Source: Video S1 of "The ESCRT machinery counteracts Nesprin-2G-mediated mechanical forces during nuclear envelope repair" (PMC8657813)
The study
The authors use live imaging of cultured human HT1080 cells to study transient ruptures of the nuclear envelope during interphase, and test what the ESCRT-associated protein BROX does there by removing it with siRNA or CRISPR-Cas9.

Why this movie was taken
To follow nuclear integrity in cells with and without BROX. Cells stably express mCherry-NLS (shown in grey), a red fluorescent protein carrying a nuclear import signal; signal in the cytoplasm reports loss of nuclear envelope integrity. Clips appear to play one after another, labelled in the frame: the first is HT1080 siCTRL (control siRNA), the last HT1080 δBROX (BROX gene deleted). Clips between them probably include BROX siRNA, with or without siRNA-resistant GFP-BROX, but this is unsure. An arrowhead in the first frame points to one cell. Spinning disk confocal; the methods give one image every 5 min, and low-dose reversine beforehand to make ruptures more frequent. No clock is seen in the first or last frame. Scale bar 10 µm.

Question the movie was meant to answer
How does mCherry-NLS distribute between nucleus and cytoplasm over time, and does this differ between conditions?

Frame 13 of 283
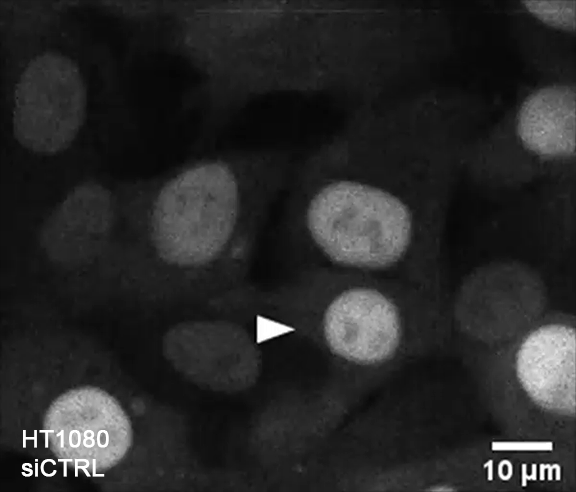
These HT1080 fibrosarcoma cells keep mCherry-NLS in their nuclei by constant work: importins carry it through the nuclear pores, RanGTP releases it inside, and the double membrane, backed by the lamina, stops it leaking out. If the envelope tears, the protein should spill into the cytoplasm faster than import can return it. Once the hole is sealed, import should refill the nucleus, so the signal reports both rupture and repair. In other work, actomyosin forces on the nucleus promote such tears, while BAF, LEM-domain proteins and ESCRT-III help close them. BROX has a Bro1 domain that binds ESCRT-III subunits, and the experiment asks whether recovery needs it.

These control cells still have BROX. The marked cell's nucleus holds its reporter against a nearly dark cytoplasm, so its envelope is intact and importing. Darker patches inside it, and in its neighbour above, are probably nucleoli, which take up less of the reporter. Some nuclei are much dimmer; they may express less, lie partly out of focus or have leaked earlier, and one frame cannot separate these. Small faint bodies beside two nuclei could be micronuclei, which reversine would favour by causing chromosome missegregation, but without a DNA marker that is a guess.

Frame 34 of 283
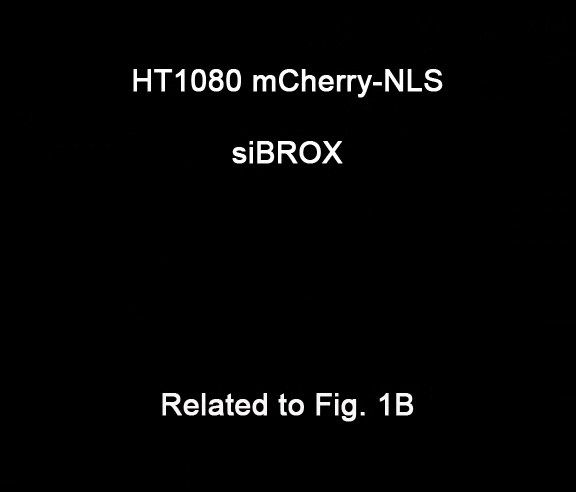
The control cell tears its nuclear envelope and then recovers. Its nucleus narrows as it slides past a neighbour, and at frame 18 a small, dimmer bleb pushes out of one tip, although most mCherry-NLS is still inside. One frame later the reporter has flooded the spindle-shaped cytoplasm and the nucleus is barely distinct. The bleb probably marks where the lamina gave way, but no hole is resolved. A nuclear outline is back by frame 20, about half of the lost nuclear signal has returned by frame 23, and most of it by frame 27. Outward diffusion through a hole would explain the spill, and slower importin-driven transport the refilling, which implies that the hole has closed or shrunk enough for import to win. Every frame in this clip is a new image, so at 5 min per image half recovery took about 20 min. The cell then shortens and migrates on with a single nucleus, which argues against mitosis. ESCRT-III and BROX are not visible here, so their part remains inferred.

The dim nucleus nearby stays dim against dark cytoplasm, which favours low expression over recent leakage.

The control clip has ended; a title introduces siBROX cells, whose recovery can now be compared with this one.

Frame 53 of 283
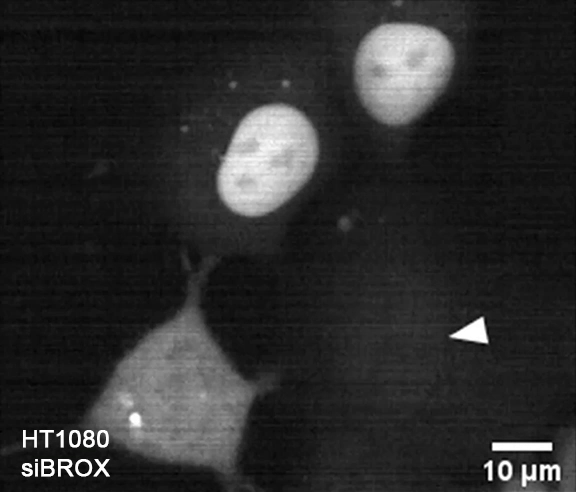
Two BROX-depleted cells lose nuclear compartmentalisation here, probably for different reasons. The marked cell's nucleus is intact but weakly expressing at frames 46 to 49: it stands clearly above a dark cytoplasm and carries a small bleb at one end. It dims by frame 50, and by frame 51 the reporter has merged into a faint haze, still present at frame 53. The cell stays spread and the neighbouring nuclei stay sharp, so an interphase rupture at or near the bleb is the likely cause; the hole itself is not resolved.

Its neighbour loses its nuclear boundary abruptly, between frames 47 and 48. This cell then shrinks, pulls in its edges and leaves thin retraction processes, with the reporter even throughout. That is how cells look when the whole envelope breaks down and they round up for mitosis, so mitotic entry is more likely than a local tear, although chromosomes are unlabelled.

Two other nuclei keep their reporter, so BROX loss does not abolish import or retention everywhere. Several frames in this clip repeat the previous image: frames 51 to 53 cover only two images, too short to show failed repair. The neighbour's bright puncta are probably lysosomal mCherry.

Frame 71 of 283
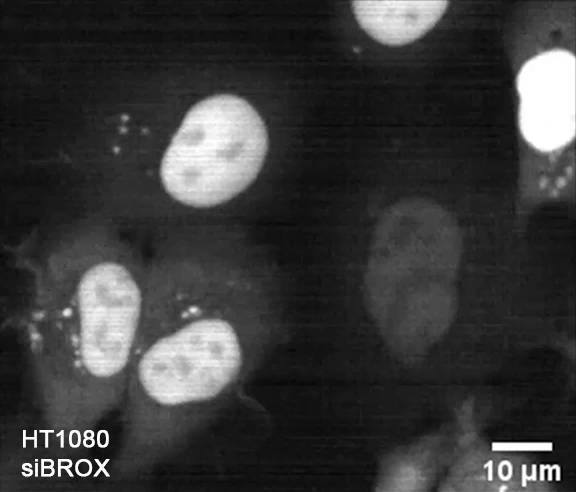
The neighbouring BROX-depleted cell divides. It rounds up at frame 55, and by frame 56 two cells sit joined by a thin bridge, both with mCherry-NLS spread evenly. Two nuclei begin to refill around frames 63 to 65, then brighten as the cytoplasm dims and nucleoli reappear. Mitotic envelope breakdown followed by reassembly explains this. Despite BROX siRNA, these daughters can rebuild a sealed envelope and import strongly, so depletion does not block either process outright. The division also gives a rough clock: loss of the nuclear boundary to cleavage took five images, about 25 min at 5 min per image, a usual pace for human mitosis.

The marked cell does not divide. Its nucleus is barely detectable at frame 55, shows a faint outline from frames 56 to 60, and by frame 71 has regained roughly 60% of the contrast it had before rupture. Allowing for repeated frames, that is about 12 images, or 60 min, whereas the control regained half in about 20 min. Delayed sealing, with continued leakage offsetting import, would explain the slower recovery, but low expression and small focus changes could contribute, and one cell cannot establish a BROX effect.

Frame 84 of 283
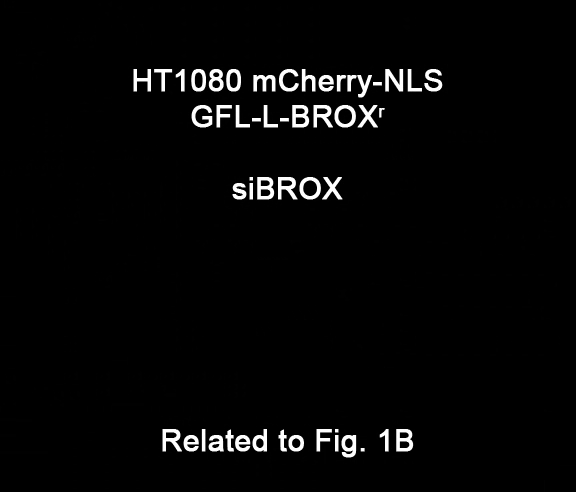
The marked BROX-depleted nucleus goes on refilling until it is nearly as full as before it ruptured. Its contrast over the surroundings rises steadily, from about 60% of the starting level near frame 71 to about 90% at frame 83, while a neighbouring intact nucleus stays at constant brightness. Import therefore outpaces leakage throughout, which fits an envelope that has sealed or nearly so. Its final dimness reflects low expression rather than a persistent leak, because it was equally dim before rupture. From loss of the boundary, near-complete refilling took about 19 images (roughly 95 min at 5 min per image). In this cell recovery without normal BROX levels is slow, but it is not blocked.

As it refills, the nucleus becomes deeply indented on one side, and the bleb present before rupture is no longer seen. Reshaping of this kind does not reopen it.

The two daughters retain their reporter, and their cytoplasm dims further, consistent with continued import into sealed nuclei. Their many small puncta keep rearranging beside each nucleus, favouring lysosomal mCherry over micronuclei.

The next title introduces siBROX cells carrying siRNA-resistant tagged BROX ("GFL" is probably a typo for GFP). Control-like refilling there would argue that delays come from BROX loss rather than off-target silencing.

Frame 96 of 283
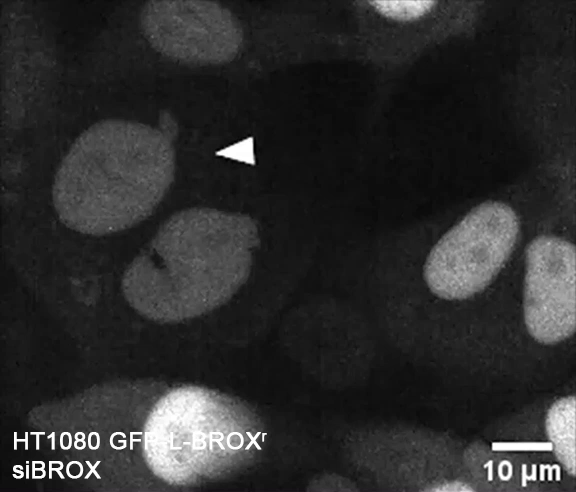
The rescue cells start with working nuclear compartments. The marked cell has lost endogenous BROX to siRNA but should carry siRNA-resistant GFP-BROX, and its nucleus holds mCherry-NLS against a dark cytoplasm, so its envelope is sealed and importing. GFP-BROX itself is not shown, so its level in this cell is unknown.

A small, dimmer protrusion extends from the nuclear edge near the arrowhead. It may be a bleb, where chromatin and nucleoplasm push through a weakened lamina; in other work such blebs often precede rupture. An adjacent micronucleus could look similar. The neighbouring nucleus has a deep cleft and an uneven margin but also retains its reporter, so deformation alone has not opened it. The two are large and similarly dim, so they could be sisters or share one binucleate cell, which reversine might favour.

The brightest cell below also has raised cytoplasmic signal: strong expression, out-of-focus light or recent leakage could explain it. This clip has yet to show rupture or rescue.

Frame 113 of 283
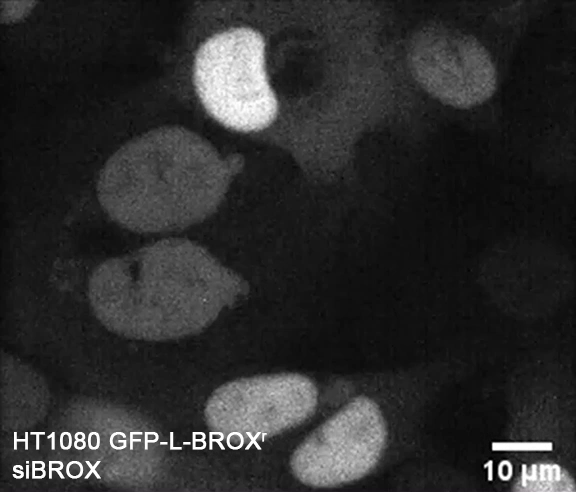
The marked nucleus ruptures and reseals within this interval. It holds its mCherry-NLS through frame 100, while its bleb lengthens into a stalked tip; at frame 101 only a faint disc remains and the bleb is lost from view. The adjacent nucleus stays sharp, which argues against focus loss and mitosis. The cytoplasm barely brightens, probably because little reporter spreads through a large cell. Import has restored a clear nuclear boundary and about half of the lost contrast by frame 105, two new images later (about 10 min), and by frame 111 nearly all of it. Recovery is at least as fast as in the control and quicker than in the marked siBROX cell, consistent with GFP-BROX restoring sealing, though this is still one cell per condition.

The protrusion regains signal along with the nucleus, favouring a continuous bleb over a micronucleus. It may mark the weak site, but the hole itself is not resolved. The neighbour's margin extends into a similar protrusion without visible leakage, so blebbing alone does not mean rupture. The edge of a strongly expressing migrating cell reaches the marked nucleus in the same image as the rupture; whether it squeezed the nucleus is a guess.

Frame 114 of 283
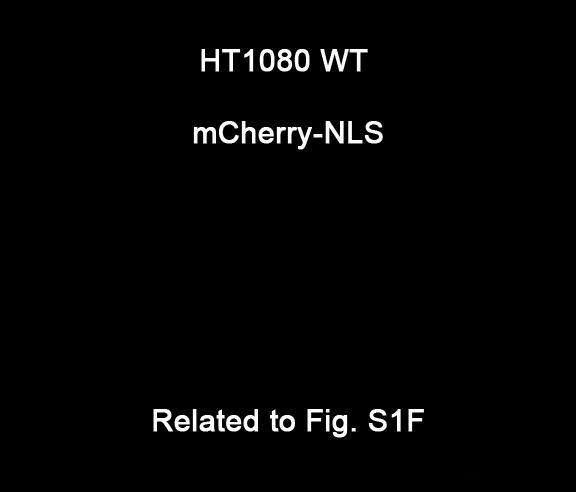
No cells are visible at this step: the rescue clip has ended with the marked nucleus refilled and its bleb still attached, so in this cell the envelope regained its barrier without the bleb retracting. That clip's label reads GFP-L-BROXr, where "L" is probably a linker, so the earlier title is better read as a garbled form of this name.

The title introduces wild-type HT1080 cells carrying mCherry-NLS, probably as the baseline for the BROX-deleted cells at the end of the movie. The genetic comparison adds a separate test. siRNA can leave residual BROX and silence other genes, whereas deletion should remove the protein permanently, although knockout cells can adapt over many divisions. If wild-type nuclei refill within a few frames of rupture and deleted ones lag, the tentative delay in the marked siBROX cell would gain independent support.

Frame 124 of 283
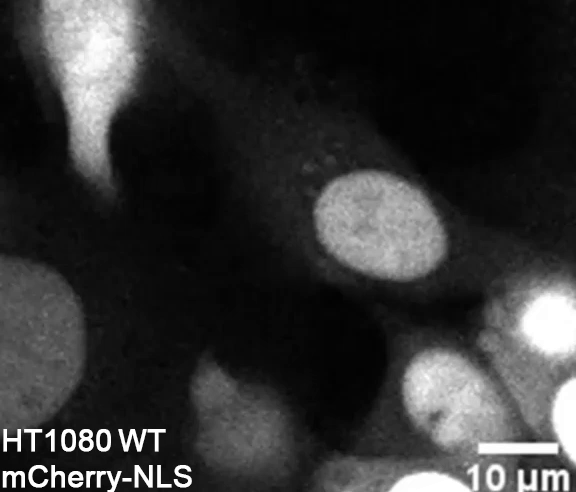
The wild-type cells, with an intact BROX gene, show at least one working nuclear barrier before any rupture can be followed. The central nucleus concentrates mCherry-NLS well above a faint cytoplasm with a sharp, smooth oval edge, so import outpaces leakage. Its lamina is probably not under obvious local strain, as no bleb is visible. The few dim puncta beside it are probably lysosomal mCherry.

The tapered cell at the upper edge is different: its reporter fills the cell body down to the narrow tail, with no clear nuclear boundary. A recent rupture would explain this, since its elongated shape argues against mitosis, but a nucleus outside the field or focal plane could too. The dim, irregular cell below is similarly ambiguous.

The brightest nuclei sit in visibly bright cytoplasm, so raised cytoplasmic signal alone does not prove leakage; strong expression or out-of-focus light may contribute. Sudden loss and refilling within one cell will be the better test.

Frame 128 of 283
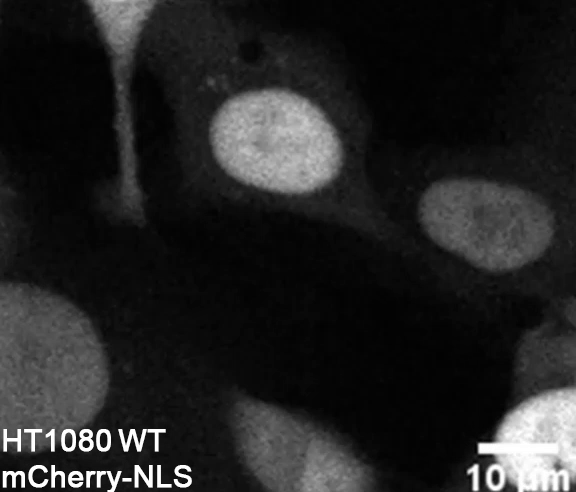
The wild-type cells are migrating, and those whose nuclei can be followed keep their envelopes closed. The central nucleus moves about 17 µm while its neighbours move in other directions, so this is cell movement rather than stage drift. It stays smooth and oval and holds mCherry-NLS well above its cytoplasm, so the forces of moving have not opened it. Round dark spots in that cytoplasm are probably vacuoles or vesicles that exclude the reporter.

The tapered cell draws its body out of view and leaves a long tail that narrows as it stretches, typical of a migrating cell whose rear is slow to detach. At frame 126 a brighter region appears in its body, perhaps the nucleus; the tail still carries clear signal, so leakage remains possible.

The dim lower cell now shows a brighter oval beside a duller area. This could be a nucleus only modestly enriched in reporter, as after partial leakage, or two overlapping cells. A newly arrived dim nucleus has a dark cytoplasm, as expected for low expression with an intact barrier.

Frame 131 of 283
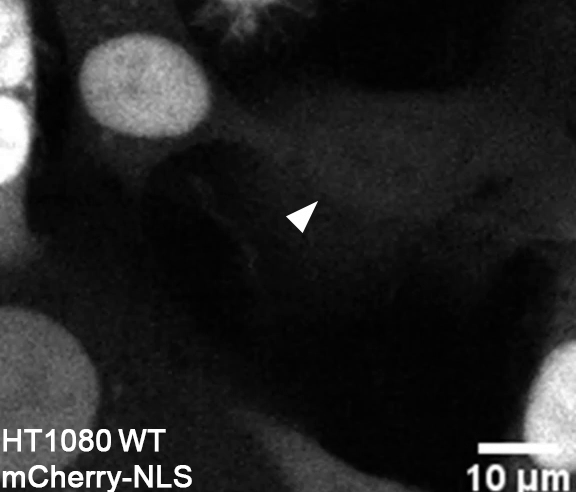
The low-expressing wild-type cell has now ruptured its nuclear envelope. Its nucleus still holds mCherry-NLS above a dark cytoplasm at frame 129, but by frame 131, when the arrowhead appears, the nuclear boundary is gone and a faint, almost even haze fills the broad cell body. Outward diffusion through a hole would outrun import and dilute the small nuclear pool into a much larger volume, which explains why the cytoplasm brightens so little. The cell stays flat and spread, which argues against mitosis, and the neighbouring nuclei keep sharp edges, so a general loss of focus is unlikely.

Just before rupture this nucleus was flatter, with an angular lower edge, perhaps reflecting cytoskeletal strain, but no bleb or hole is resolved. BROX is present here, so having it does not prevent rupture; the test is how soon the nucleus refills.

The tapered cell's tail thins to a short streak and then disappears, consistent with rear retraction, so its nuclear state remains unresolved.

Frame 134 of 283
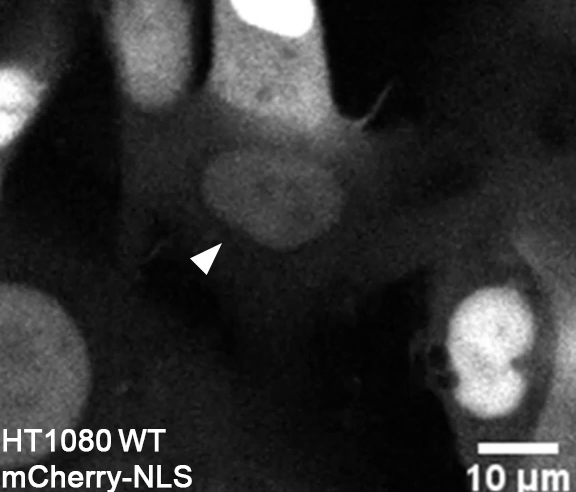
The ruptured wild-type nucleus is already refilling, so its envelope has probably resealed, or its hole has shrunk enough for import to outrun leakage. At frame 131 mCherry-NLS was almost even throughout the cell; by frame 133 a faint nuclear outline is back, and by frame 134 the edge is clear and darker patches, probably nucleoli, are visible inside. About half of the lost contrast has returned and the cytoplasm keeps some haze, so recovery is incomplete. A clear boundary thus returns in two new images (10 min at one image per 5 min), in line with the siCTRL and rescue cells and faster than the marked siBROX cell. The true time may be longer: the central nucleus travels 8 to 10 µm per image, against about 1.2 µm/min for fast HT1080 cells elsewhere (PMC11957292), so images in this clip could be more than 5 min apart.

The bright-nucleus neighbour has a notch that deepens between frames 133 and 134, and round dark bodies, probably vacuoles, press into its other side. It keeps its reporter, so local deformation alone does not open it.

A strongly expressing cell pushes in beside the marked nucleus, but only after the rupture, so it probably did not cause it.

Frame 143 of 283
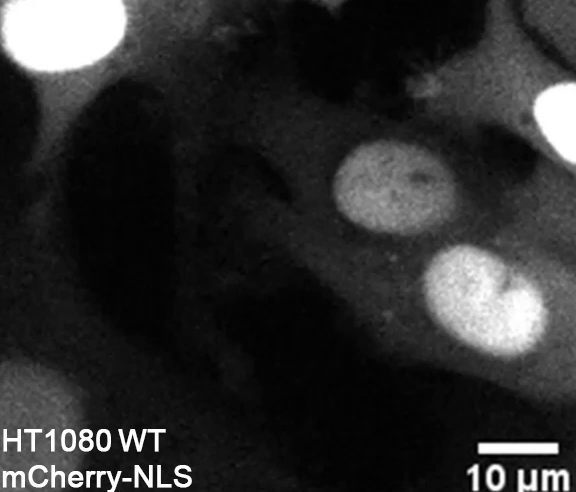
The ruptured wild-type nucleus keeps its restored barrier and goes on refilling. The arrowhead is gone, but the nucleus can be followed from image to image: at frame 136 it stands clearly above its cytoplasm, at frame 138 it is brighter and more oval, and at frames 139 and 141 it stretches into a rod as the cell migrates away trailing a long tail; it has left the field by frame 143. By frame 139, five images after rupture (about 25 min if images are 5 min apart), its brightness is close to the level before rupture, though haze from the strongly expressing cell alongside may add a little. Sustained retention during such stretching favours a sealed envelope over a brief rebound. The dimmer oval nucleus now beside the bright one came in from outside the field.

The bright nucleus tests the barrier mechanically. It smooths into an oval as the adjacent vacuoles shrink away, while its notch becomes a small enclosed dark spot, then reopens as a cleft. A persistent envelope infolding filled with cytoplasm would explain this. It retains its reporter throughout, so repeated reshaping has not breached it.

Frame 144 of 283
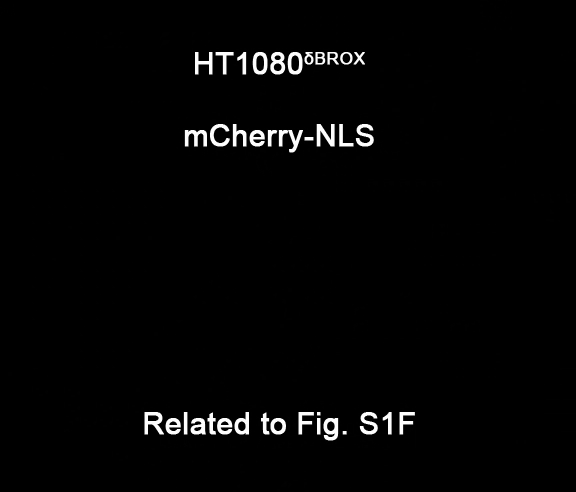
No cells are visible at this step. The wild-type clip has ended with its notched nucleus and oval neighbour both holding mCherry-NLS, while the ruptured cell had regained a clear nuclear boundary within two images and most of its reporter before it migrated away.

The title introduces the BROX-deleted cells. Their nuclei should first show whether import and retention work without the protein before any rupture. After a rupture, the course of refilling matters more than the rupture itself. A slow but steady return would suggest delayed sealing, perhaps because ESCRT-III or other factors close the hole without BROX. A nucleus held at a low plateau would fit a persistent leak, and recovery followed by renewed loss would suggest a weak repair that reopens. About 139 frames remain. Some will be title, and in the last three clips about two frames in five only repeat the image before, so what is left is probably nearer 6 h than 12 h at 5 min per image. Even a slow recovery could still be followed.

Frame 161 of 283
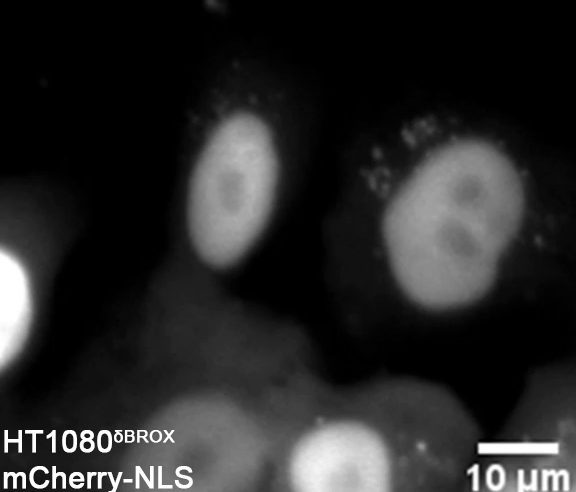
The BROX-deleted cells can build a working nuclear barrier. Both upper nuclei hold mCherry-NLS well above a nearly dark cytoplasm, with sharp edges and darker patches that are probably nucleoli, so import and retention do not require BROX while the envelope is intact. Between frames 158 and 161 the elongated nucleus rounds its tapered lower end and the larger one keeps a shallow indentation, with no visible leakage from either. Puncta beside the larger nucleus regroup into clusters, which fits mobile lysosomes better than micronuclei.

The dim cell below differs: its nucleus stands only modestly above a clearly raised cytoplasm. An earlier rupture with incomplete refilling would explain this, as would weak import or a nucleus partly out of focus. Its contrast hardly changes over these three frames, too short a time to call it a plateau. No rupture has been seen in this clip, so the test of repair without BROX has yet to begin.

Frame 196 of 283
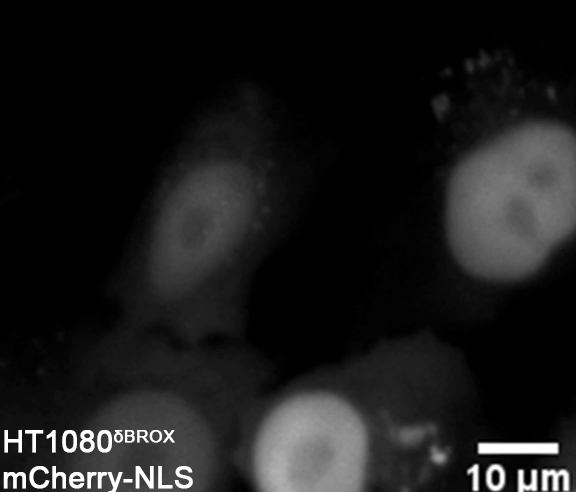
BROX-deleted cells rupture repeatedly here, and they do not recover alike. The elongated nucleus narrows towards its lower end but holds its mCherry-NLS at frame 173; at frame 174, when the arrowhead appears, the reporter is even throughout the spread cell. A nucleolus-like dark patch persists and the cell stays flat, so interphase rupture fits better than mitosis. No refilling is seen for about six images. A faint nuclear outline returns around frames 186 to 188 and the edge is clear by frame 196, 13 images after rupture (about 65 min at 5 min per image), against two images in wild type. The nucleus is still less than half as bright as before, only partly explained by the roughly 30% dimming of the larger, intact neighbour. A hole that stays open longer would explain this, though slow import could too.

The lower neighbour leaks only partly. Between frames 181 and 188 its nucleus loses about a third of its brightness while its cytoplasm doubles; both have largely returned by frame 196. The dim lower cell also seems to leak: at frame 164 its nucleus drops by about a third, its cytoplasm brightens slightly, and the outline sharpens again by frame 168 without regaining its earlier brightness. Small or short-lived holes can therefore close quickly without BROX.

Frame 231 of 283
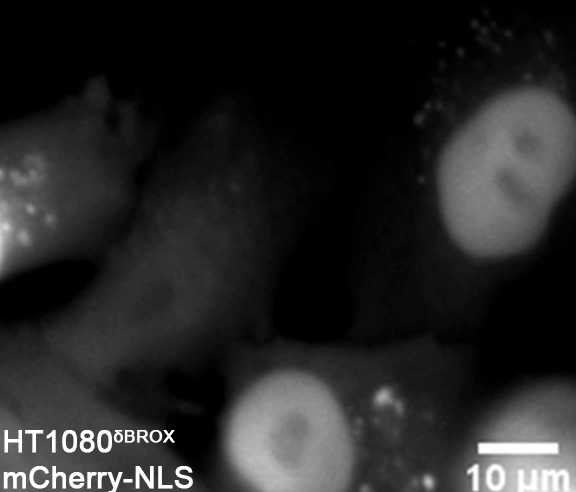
The BROX-deleted cell rebuilds its barrier, leaks briefly, reseals, and then loses it completely again. Its edge is clear through frame 203. At frame 204 the nucleus drops by about a quarter and the cytoplasm brightens, then the nucleus refills by frames 208 to 209: a partial leak mended in two or three images. From frame 218 its lower end turns angular, and by frames 221 to 226 a small bulge, probably a bleb, projects from one corner. At frame 228 mCherry-NLS is almost even through the flat, spread cell, and it stays so at frame 231. The larger neighbour stays sharp, so focus loss is unlikely. The same end narrowed before the first rupture, so a persistently weak lamina or a fragile repair could have reopened there, though the hole is not resolved.

Its neighbours leak in the same period. Between frames 221 and 224 the lower neighbour's nucleus loses about a quarter of its signal while its cytoplasm brightens, and the cytoplasm has cleared by frame 231. The dim lower cell's outline disappears by frame 226 in a brighter cytoplasm, as after rupture, though nuclear movement is possible. A cell also moves in alongside. Clustered leaks suggest a shared mechanical strain, so repeated rupture alone does not implicate BROX.

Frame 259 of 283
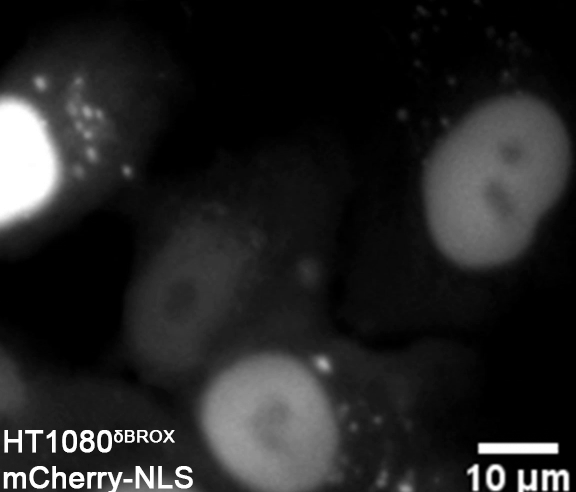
The BROX-deleted cell again recovers slowly after a full rupture. mCherry-NLS remains nearly even through the cell at frames 234 to 236. A soft nuclear outline emerges around frames 239 to 248, but it sharpens no further, and at frame 259 a dim oval with a nucleolus-like dark patch still stands only modestly above its cytoplasm. That is partial recovery after 19 images (about 95 min at 5 min per image), against a clear edge in two images in wild type, and slower than this cell's own first recovery. A hole that closes late or still leaks would explain it, but weakened import could too, and two slow recoveries in one cell are not independent evidence. The cell also withdraws a long extension by frame 254; the thicker body could exaggerate the nuclear contrast.

The lower neighbour's nucleus, also without BROX, pushes out a pointed tip at frames 251 to 256 and is rounded again at frame 259, without visible leakage. Losing BROX therefore does not make every deformation breach the envelope. Since this same nucleus has already leaked twice, slow repair and greater fragility both remain possible.

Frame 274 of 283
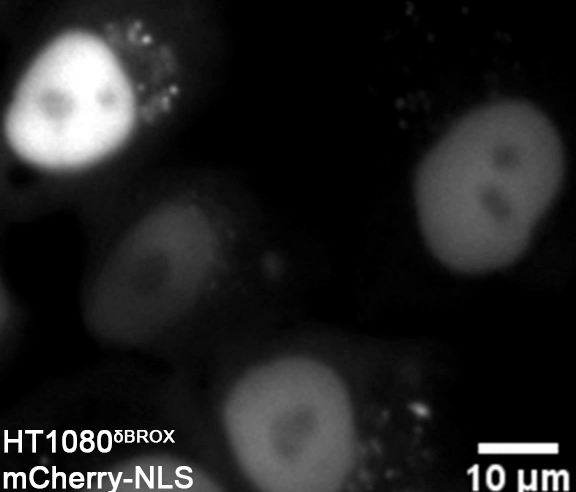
The BROX-deleted cell finally rebuilds a sharp barrier after its second full rupture. Its nucleus was only modestly above a hazy cytoplasm at frame 259 and still soft-edged at frame 264. The edge sharpens from frame 268, and by frame 274 the nucleus stands clearly above a darker cytoplasm. Nuclear brightness hardly changes while the cytoplasm empties, and the intact larger neighbour dims slightly, probably from bleaching or a small focus change. Import therefore now outruns leakage, as expected if the hole has largely closed.

A sharp edge thus takes about 24 images (roughly 2 h at 5 min per image), longer than the 13 or so after the first full rupture and far longer than the two in wild type. Repair without BROX looks delayed in this cell, not abolished, although slow import remains possible.

The nucleus's lower end tapers again around frames 264 to 271, but no new leak follows. The strongly expressing neighbour migrates into view with its reporter retained.

